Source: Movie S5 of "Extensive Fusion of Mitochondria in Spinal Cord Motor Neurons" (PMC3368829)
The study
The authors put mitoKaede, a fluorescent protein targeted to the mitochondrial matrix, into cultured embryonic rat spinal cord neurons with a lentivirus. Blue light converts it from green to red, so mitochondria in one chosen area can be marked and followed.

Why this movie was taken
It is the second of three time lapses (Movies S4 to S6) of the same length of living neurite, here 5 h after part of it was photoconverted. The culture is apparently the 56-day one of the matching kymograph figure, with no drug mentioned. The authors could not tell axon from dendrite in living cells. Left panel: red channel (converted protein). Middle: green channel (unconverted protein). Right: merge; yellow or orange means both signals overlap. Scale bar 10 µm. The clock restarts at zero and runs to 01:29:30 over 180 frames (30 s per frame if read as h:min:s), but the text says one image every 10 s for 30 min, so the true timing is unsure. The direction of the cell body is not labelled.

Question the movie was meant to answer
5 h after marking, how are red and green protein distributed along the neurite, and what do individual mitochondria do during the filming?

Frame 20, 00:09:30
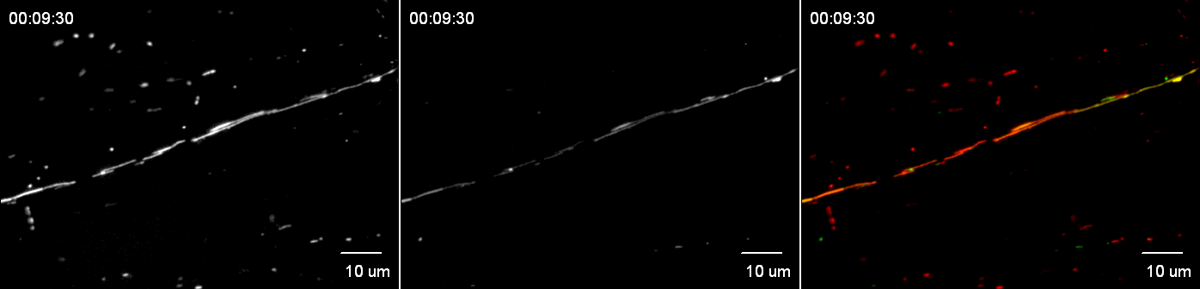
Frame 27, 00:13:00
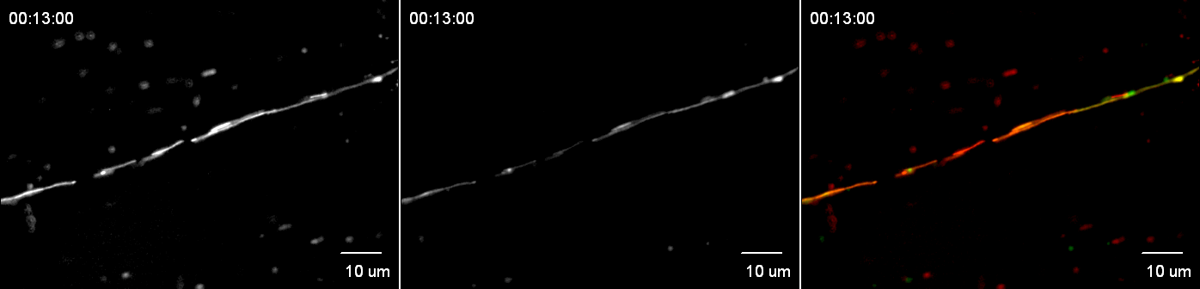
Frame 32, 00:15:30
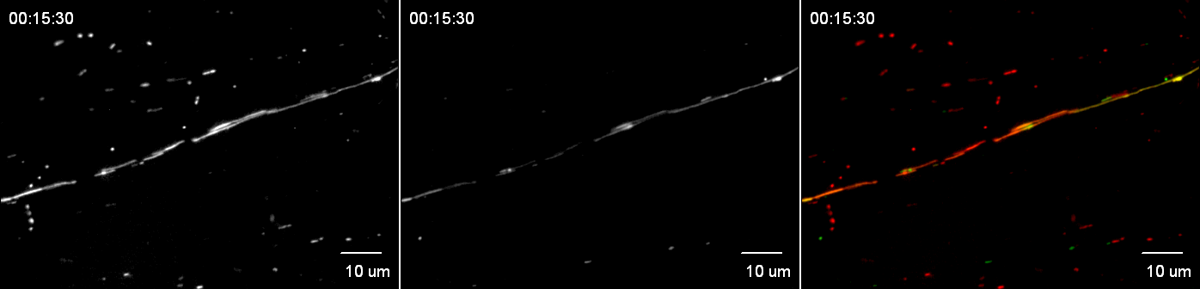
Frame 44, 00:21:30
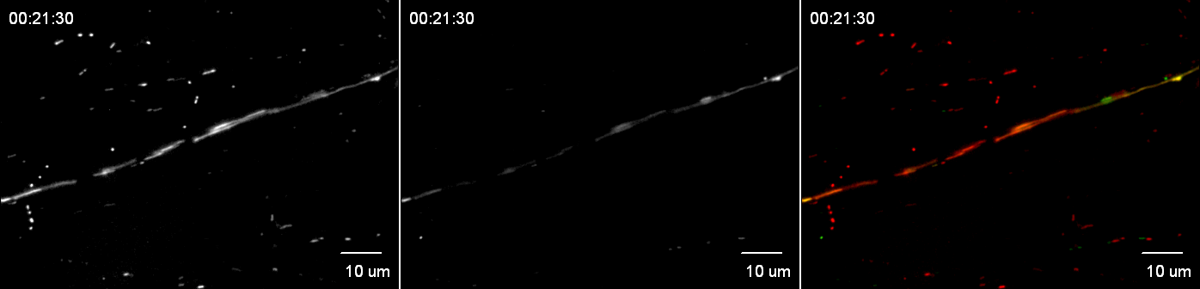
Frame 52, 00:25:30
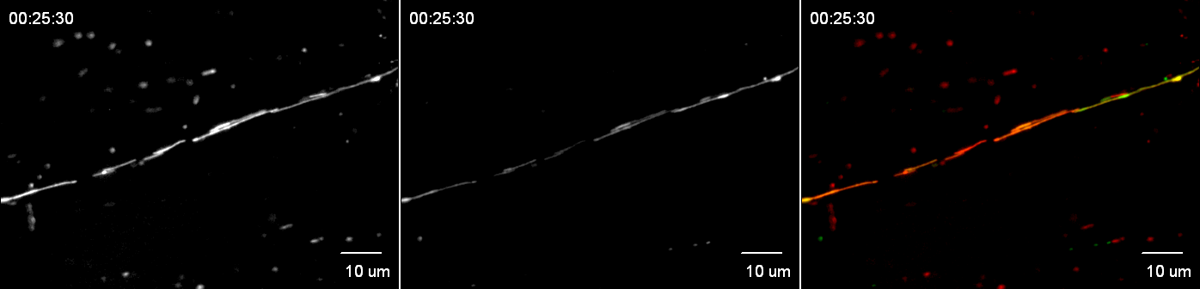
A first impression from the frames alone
The one clear fusion looks partial rather than a full merger. Frames: per the notes, between 17:30 and 18:00 the docked body lost only about a third of its unconverted signal, while 5-6 µm of adjoining thread gained about half. Knowledge: full fusion usually lets matrix protein equilibrate within seconds. A compact remnant after a sudden transfer could mean a transient (kiss-and-run) fusion, a narrow connection, or simply a thicker organelle at equal concentration. Whether converted protein moved back into the small body was not established, and that would separate these readings.

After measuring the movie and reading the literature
Docked mitochondrion mixes with thread; no partial fusion shown
A small unmarked mitochondrion that had sat against a marked thread for about 25 images suddenly shared its contents with it, and within two images their green-to-red mix was nearly the same, which is what ordinary full fusion looks like, although up to about a quarter of its protein could have stayed behind unseen.

One limit comes first: the docked body overlaps several red threads within a few pixels, so its own ratio cannot be isolated, and membranes are not seen.

The transfer itself is real. An unconverted mitochondrion sat beside the gap from about frame 11. Between frames 36 and 37 it lost green and one thread gained it. The passing green body of frames 32-34 was followed away, still green, so it is not the donor.

The claim that this was only a partial fusion does not hold up. The clump's green did fall by a third, but almost half of that signal was there before the body arrived; the body's excess fell by 61-78%. The reader's own test was the ratio. The step between body and thread was 0.56 while docked, 0.20 in frame 37 and 0.05 afterwards, below the 0.09 at that spot before docking, and it stayed low in frames 51-59. Patch size and small channel offsets do not change this. A later body that docked there without mixing did hold a visible step, so the measurement can see one; after it shifted, no green-rich remnant was left.

One measurement goes against me. Subtracting the earlier image leaves a residue richer in green than the thread (ratio 0.98-1.86). The fused thread's own gain inside the patch can explain all of it, if that thread fills about three quarters of the patch. If it fills none, about a quarter of the green stayed behind. Full mixing is therefore the simplest reading, at about 75%, not a proof. Return flow of red is not shown.

The same end state was reached in 3 of 3 events measured. In Movie S2 the joined organelle ran from 0 to 2.9 along its length in frame 32 and was 0.41-0.53 by frame 45; later single segments strayed to 0.28 at the thin end and 0.74 once. In Movie S3 the thread evened out between frames 32 and 39-44; the far end of the red knob later read only 0.13-0.19, and red is partly saturated there. Both took about ten images, against one or two here; the frame intervals are not comparable enough for a claim about speed.

The paper reports such fusions as its subject. Its Figure 4 appears to plot this very event as a green bar that ends about a fifth of the way down, without comment. Soluble matrix exchange in kiss-and-run is already described, so a brief junction remains possible but untested. The finding reduces to an ordinary fusion.

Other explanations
1. Incomplete mixing with a lasting green-rich remnant of up to about a quarter (about 15%): allowed by the unmixing test; against it, no ratio step above baseline lasts, through frames 51-59 and 99-102.
2. Kiss-and-run that mixed the matrix and then separated (about 8%): cannot be tested; nothing positive supports it.
3. Second body arriving or leaving (about 1%): the mover was followed away still green before frame 37.
4. Focus, bleaching or display artefact (about 1%): frame 37 is in focus, neighbours keep their ratio, the change outlasts the later defocus.
A narrow neck that opened slowly is compatible with frame 37 but cannot be timed: one intermediate image and an uncertain frame interval.

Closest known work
Nearest opened: PMC3368829 (source): the same phenomenon, a motile mitochondrion joining a stationary one and matrix label spreading; only this event's ratio measurement is added. 
PMC4798454 (opened, abstract, cortical neurons): about one in 14 contacts fuses; fits unfused passers-by.
PMC3359327 (opened, passages): fusion-fission pairs and kiss-and-run in HeLa and MEF cells; cites transient fusion with partial exchange of membrane proteins.
PMC3981180 (opened, passages): states that the kiss-and-run of Liu 2009 allowed soluble matrix exchange, so equal ratios do not rule it out; matrix GFP reached its full area in 2 s.
PMC3962456 (opened, passages): sudden loss from one mitochondrion on fusing with another in muscle, 30 s imaging.
PMC2771091 (Liu 2009): tried, not in the open collection.
Left as new: nothing of principle.

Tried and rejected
Summed brightness alone: misleading because several threads overlap the body. The mover of frames 32-34 as donor: left intact. Frames 44-50: defocused. Frames 75-98 as a test of the remnant: a second docked body contaminates the spot, used as a detection control instead. Red change as proof of return flow: rejected, the stub dimmed too. Baseline-subtracted body ratio: inconclusive and, taken at face value, against my reading. My earlier 10-15% limit on the remnant was not measured and is replaced by about 25% of the docked excess. A mixing rate for this movie: rejected, frame interval uncertain.

